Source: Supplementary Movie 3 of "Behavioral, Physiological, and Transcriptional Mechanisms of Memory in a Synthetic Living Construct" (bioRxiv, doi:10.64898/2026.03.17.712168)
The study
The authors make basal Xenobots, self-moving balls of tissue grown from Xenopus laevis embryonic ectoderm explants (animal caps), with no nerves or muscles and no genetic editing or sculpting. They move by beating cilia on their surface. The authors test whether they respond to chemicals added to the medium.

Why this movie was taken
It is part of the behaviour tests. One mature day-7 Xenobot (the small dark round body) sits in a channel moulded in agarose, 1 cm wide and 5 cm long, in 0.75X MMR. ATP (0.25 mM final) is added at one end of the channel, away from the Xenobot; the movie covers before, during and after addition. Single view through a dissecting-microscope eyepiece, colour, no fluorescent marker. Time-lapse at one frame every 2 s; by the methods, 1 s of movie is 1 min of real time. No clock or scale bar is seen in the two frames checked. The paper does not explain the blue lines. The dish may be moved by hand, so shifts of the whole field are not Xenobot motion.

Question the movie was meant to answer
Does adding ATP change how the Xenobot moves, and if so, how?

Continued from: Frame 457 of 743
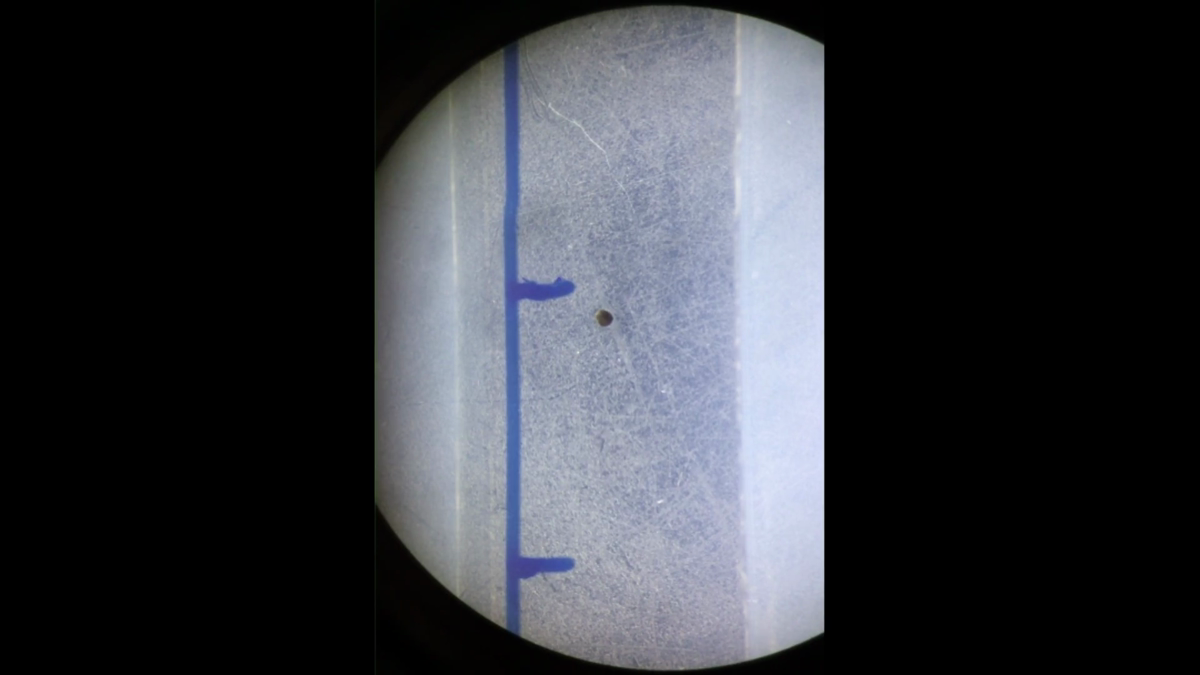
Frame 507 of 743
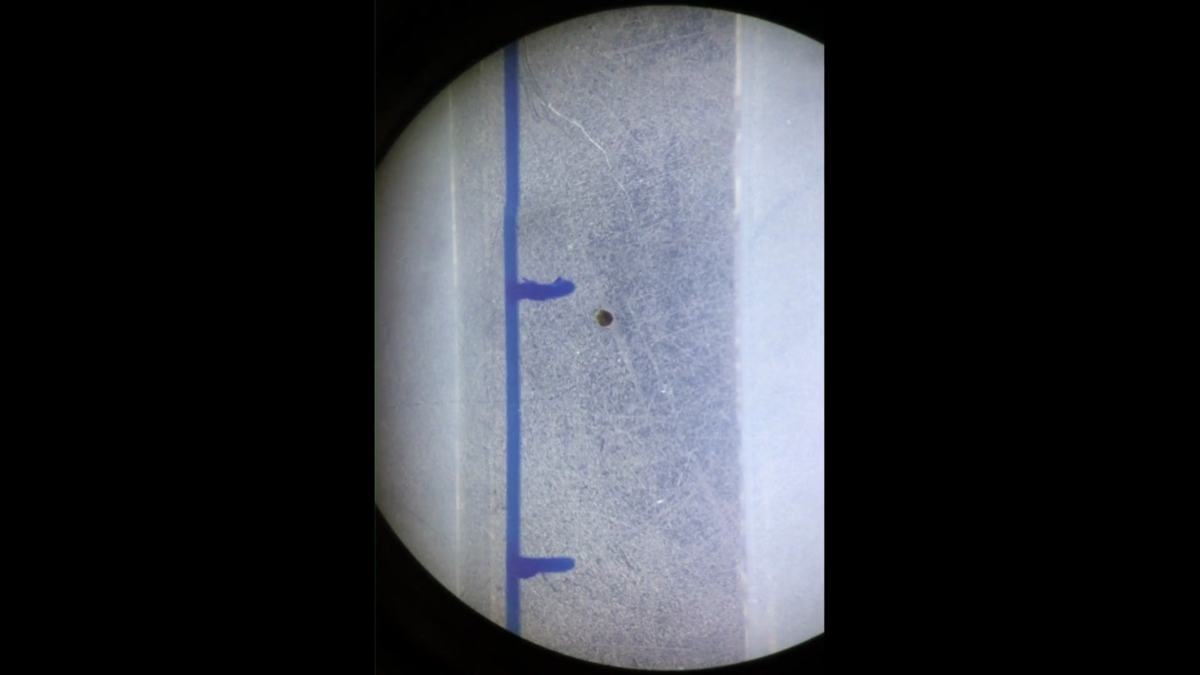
The Xenobot remains stopped, keeping its place and outline throughout another 100 seconds, longer than one baseline lap. It has now been still for about ten minutes and shows no twitch, slow turn or abortive restart.

That absence is informative. If the cilia were recovering patch by patch, uneven thrust would probably first rock or pivot the body, even before it could travel. Instead, any force they make stays too small or too balanced to overcome contact with the floor or a mucus tether. The medium itself is not quite still: the strand farther along the channel goes on drifting away from the ATP end at about 4 µm/s. The body does not share that drift, which fits resting on or being held by the floor rather than hanging free.

The stop therefore looks like a stable state, consistent with ATP or a breakdown product still acting on the surface cells, though lasting ciliary damage or simple sticking would look the same here. The tissue remains compact, but at this magnification that cannot show whether its cilia are intact or beating.

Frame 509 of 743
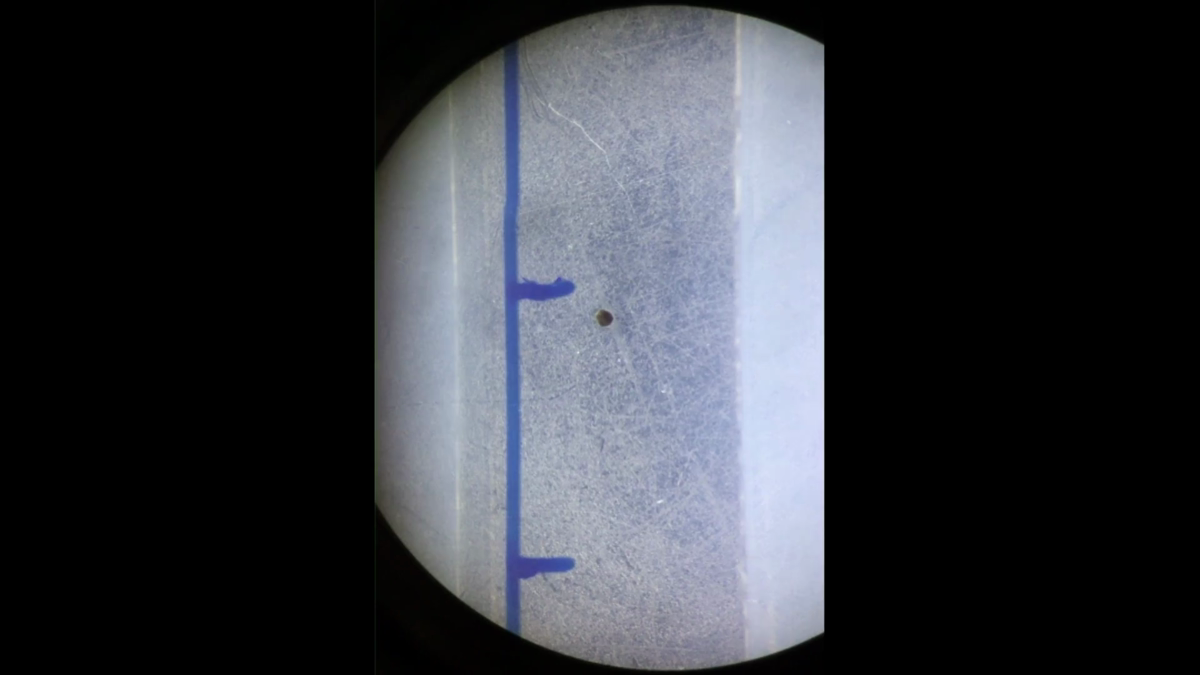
The Xenobot stays arrested, with no detectable travel or turning over these 4 seconds. At its baseline pace it would have moved about a quarter of its diameter and turned nearly 20 degrees, enough to see here. Instead its surroundings and position match, and the slight sharpening of its corners is within the image flicker, so it is not evidence of a shape change or a restart.

So short an interval adds little beyond showing that the stop continues, still without visible recovery about 12 minutes after the ATP caption appeared. It cannot tell whether the cilia are still, beating without coordination, or beating against a body that is held in place.

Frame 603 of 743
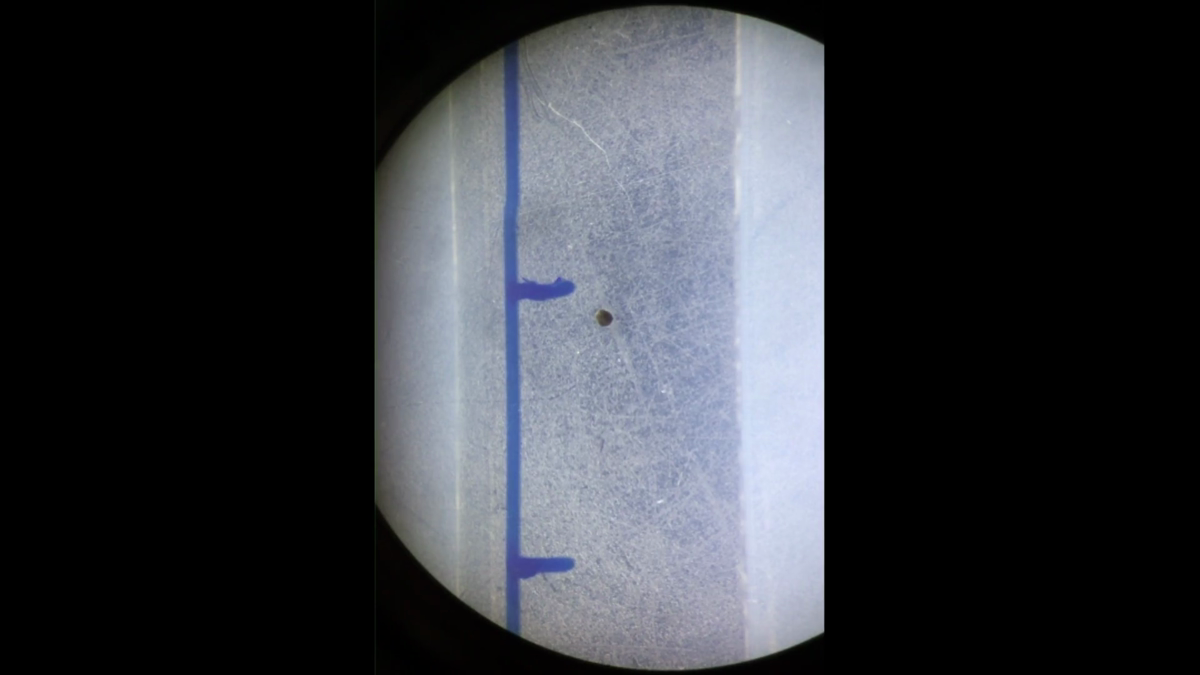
The Xenobot stays stopped for another three minutes or so, with its position, angular outline and pale edge all unchanged. The stop now totals about 13 minutes, nearly eleven baseline laps, and reaches about 15 minutes past the ATP caption, so motility shows no sign of returning.

If the cilia were still beating on a body held in place, they would pump the medium past it, and loose particles nearby should stream or swirl. The specks close to it stay put, but they are resting on the dish and would not follow weak flow. The one loose strand is many body diameters away and only creeps along the channel at 3-4 µm/s, so it says nothing about local pumping. Ciliary arrest cannot be excluded from this view, but uncoordinated beating and anchoring fit better with the bead flow seen around other ATP-treated Xenobots in this study.

The body neither swells nor loosens visibly, which argues against gross breakdown of the epithelium. Chelation of calcium by ATP is also an unlikely cause, since standard 0.75X MMR contains about 1.5 mM calcium, well above the final 0.25 mM ATP. Sustained purinergic signalling is still plausible, but unproven.

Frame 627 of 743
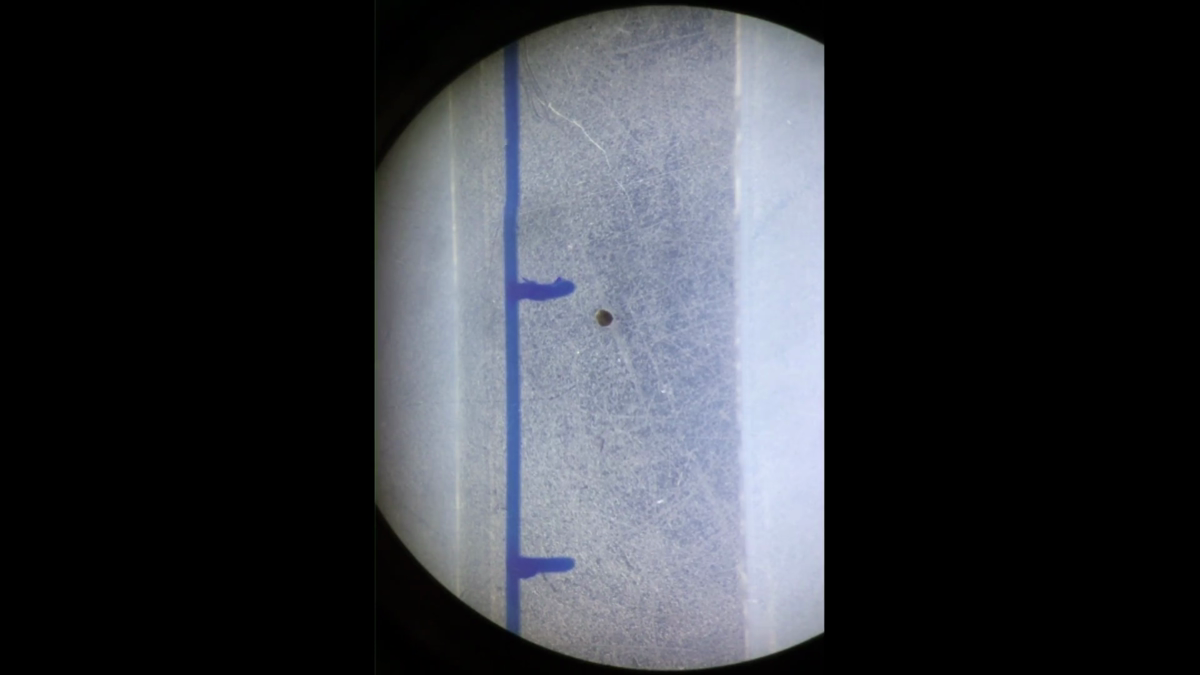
The Xenobot stays arrested for another 48 seconds, long enough for nearly two-thirds of a baseline lap. It holds its place and the same angular face throughout, with no brief excursion or turn, and the slight differences along its edge are within the image flicker. The stop now totals about 14 minutes, and the ATP caption appeared about 16 minutes ago.

The body's failure to pivot still means that any remaining ciliary torque is too weak, too uncoordinated or too firmly resisted to turn it. This short interval adds duration but does not separate sustained purinergic signalling from ciliary damage or from mucus or floor contact holding the body. The tissue remains compact, so whatever stopped it has not visibly broken up the epithelium. Washing out the ATP would be a better test than longer watching: renewed circling would point to a reversible effect of the medium.

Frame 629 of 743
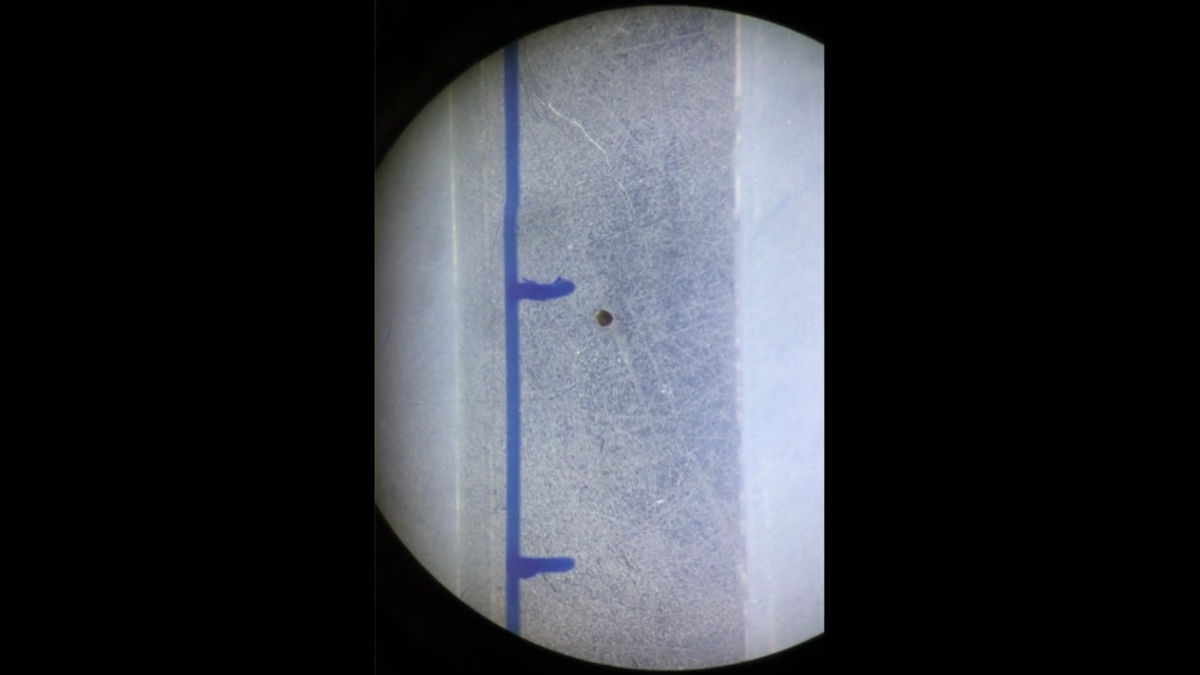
The Xenobot stays arrested through these 4 seconds. At its baseline pace it would have travelled about a quarter of its diameter and turned by nearly 20 degrees. Instead it keeps its place against the dish scratches and shows the same angular face with its pale edge, and the small differences along its outline are no larger than the image flicker.

So short an interval rules out a sudden restart at anything near the old pace, but not a very slow creep. It adds nothing on whether the multiciliated cells have stopped beating, lost coordination, or are still beating on a body held by mucus or floor contact. About 16 minutes after the ATP caption appeared, the tissue is still compact and shows no sign of regaining motility.

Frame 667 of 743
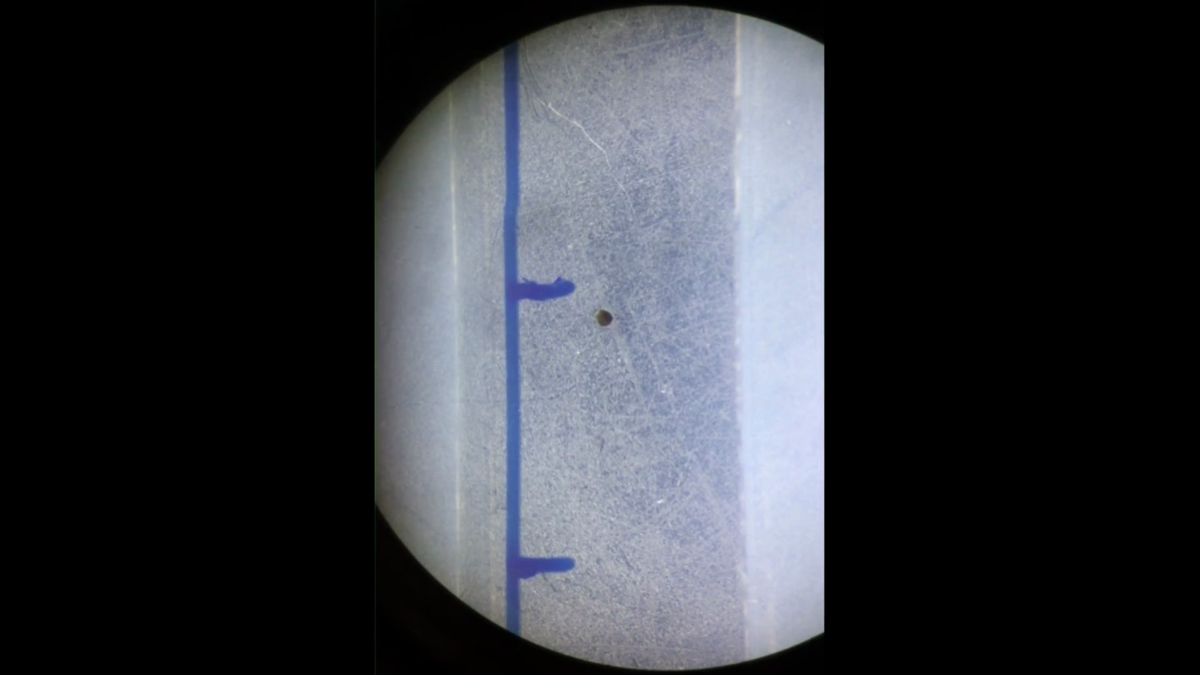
The Xenobot stays arrested for another 76 seconds, about one baseline lap. A circling body could be back at its starting point after that time, but this one holds its place and angular face throughout, so it has not made and closed a loop. The stop now totals about 15.5 minutes, and the ATP caption appeared a little over 17 minutes ago.

If ATP is the cause, it is probably acting as an outside signal rather than as fuel. Ciliary dynein runs on ATP made inside the cell, and charged extracellular ATP does not readily cross the membrane, so extra ATP in the medium would not be expected to power the beat directly. Receptor signalling that stops or uncoordinates the cilia, or triggers mucus release, still fits, as does simple sticking to the floor. The tissue remains visibly compact, with no sign of restarting.

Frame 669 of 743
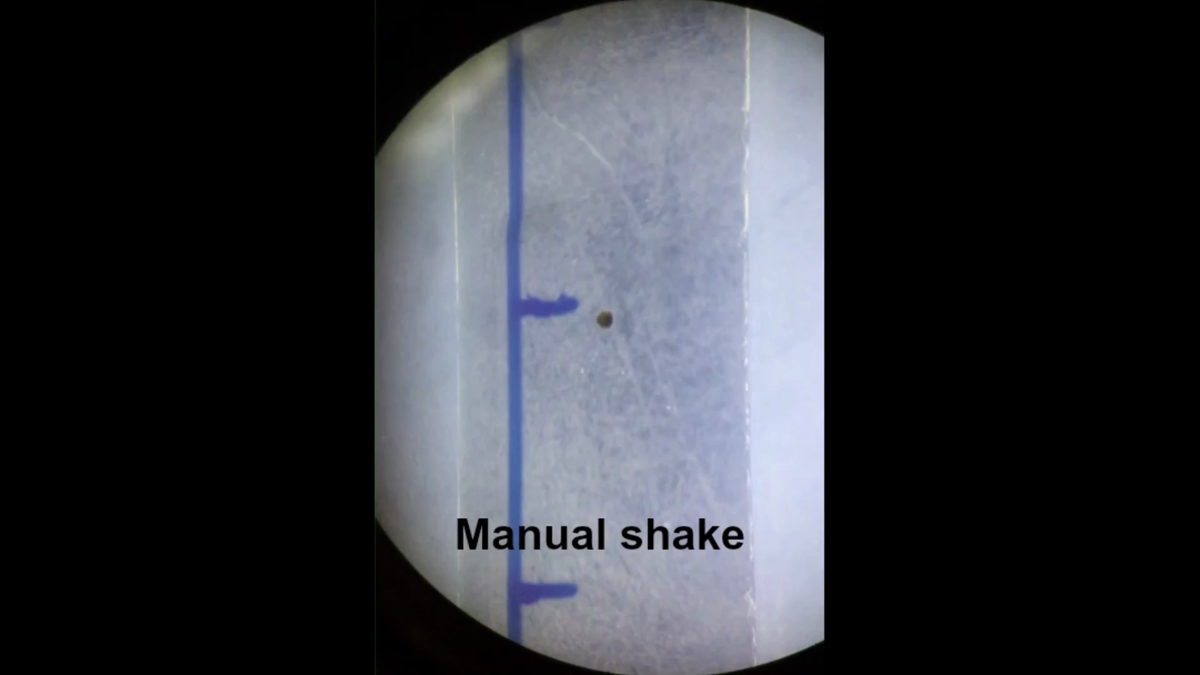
The Xenobot is being moved by hand rather than by its cilia: the "Manual shake" caption marks a deliberate mechanical test of the arrested body. The whole dish jumps and blurs, but the body does not travel with it, ending about one diameter along the channel from its resting place relative to the floor specks and marks. That is roughly four times its baseline pace for 4 seconds, so sloshing medium and the body's own inertia probably moved it, with some parallax from the moving dish possible.

If that shift is real, firm attachment to the floor becomes unlikely, though weak sticking or a mucus tether that gave way still fits. The test now depends on what follows. A freed body whose cilia still beat in coordination should resume circling once the medium settles; one with arrested or uncoordinated cilia should come to rest again. The shake also mixes the medium, so any later change could be mechanical or chemical.

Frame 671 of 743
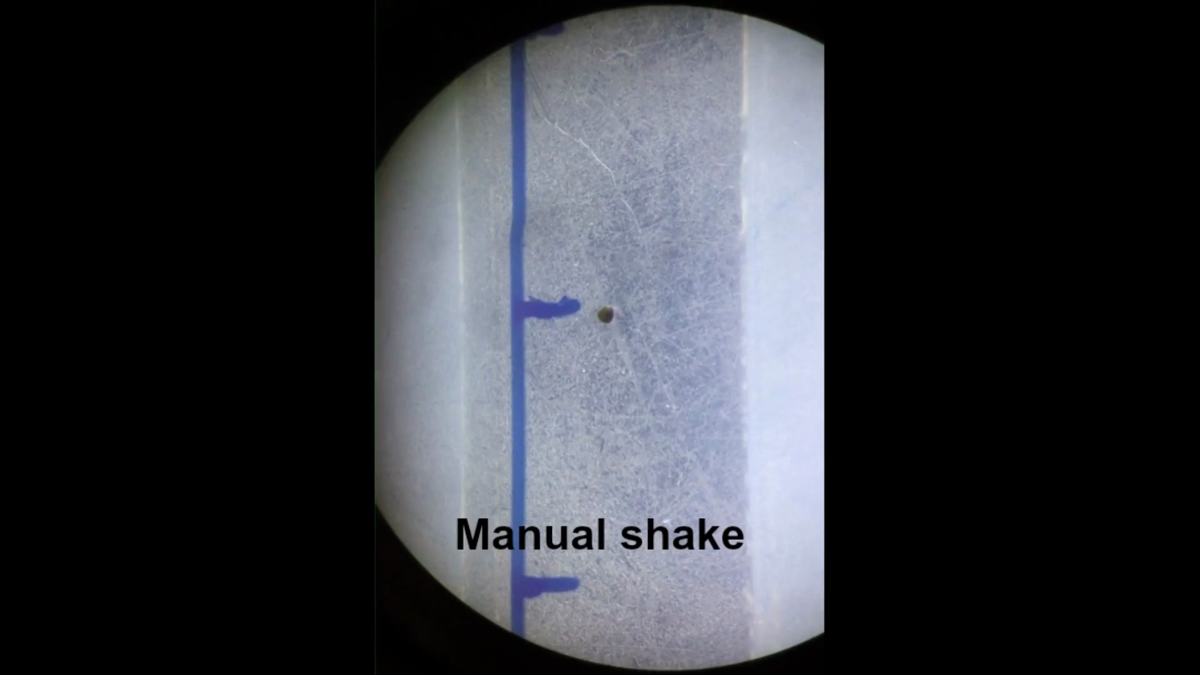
The Xenobot has shifted again now that the dish is nearly still, but its cilia cannot yet be credited. Over these 4 seconds the body moves about a third of its diameter along the channel, toward the level of the nearer floor mark, while the floor specks keep their places once a roughly 3% change in image scale is allowed for. That is about 40 µm/s, close to the baseline pace.

Medium still swirling after the shake could easily carry a passive body that far, and a tilted dish in the last frame could add parallax, which also makes my earlier one-diameter estimate less certain. Renewed ciliary thrust would look the same over so short a step. Its continued mobility does weaken firm attachment to the floor. The tissue stays compact despite the jolt. Sloshing should die away within seconds to tens of seconds, so sustained clockwise circling would show that the cilia can still beat together, whereas coasting to rest would favour arrested or uncoordinated beating.

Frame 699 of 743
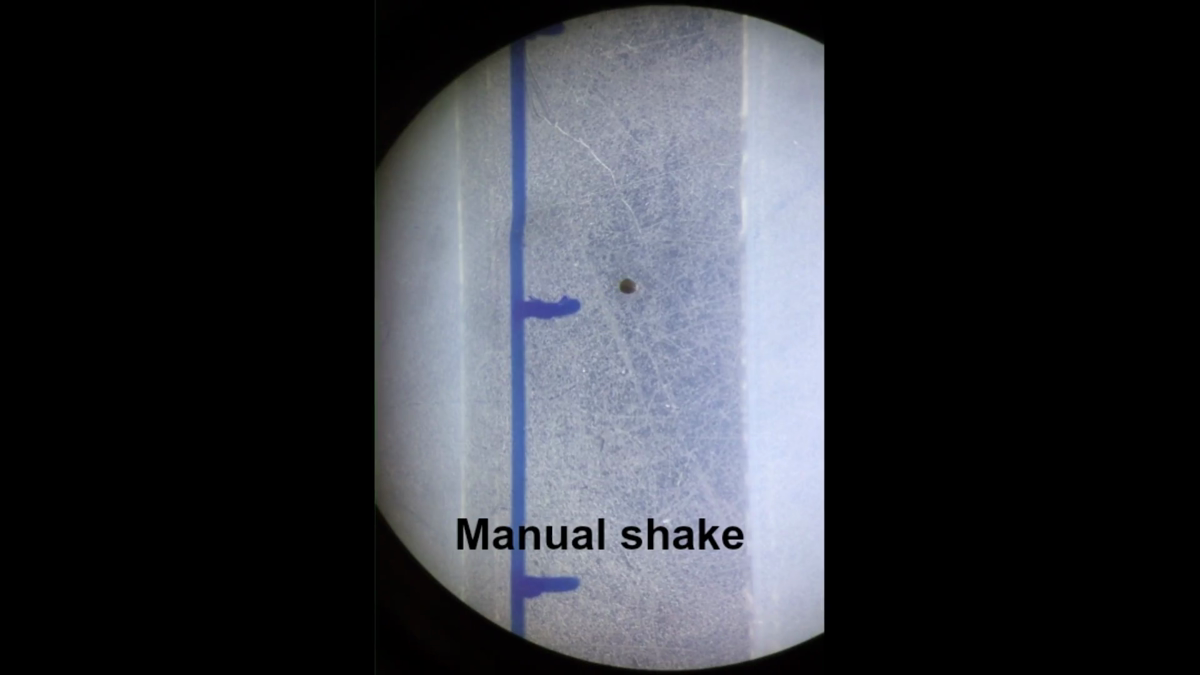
The Xenobot is moving again, probably with some ciliary thrust, but it is losing speed all the way. Over these 56 seconds its pace falls smoothly from about 32 to 17 µm/s, without levelling off, as its path bends clockwise by about 55 degrees, away from the marked side. A baseline swimmer would turn nearly five times as far and keep about 40 µm/s.

Two things favour ciliary power. The body turns clockwise along with its path, and roughly the same face leads as in the baseline loops, as it should if thrust is fixed to the tissue. The loose strand far along the channel creeps at only about 4 µm/s, with no matching burst and decay, so no strong current is running the length of the channel. Against this, steady fading is also what shaken, circulating medium would do, and the strand cannot report a local swirl near the body.

If the thrust is real, at least some multiciliated cells still beat together, and a hold by mucus or the floor, broken by the shake, contributed to the long stop. Mechanical stimulation or dilution of local ATP might instead have briefly improved coordination.

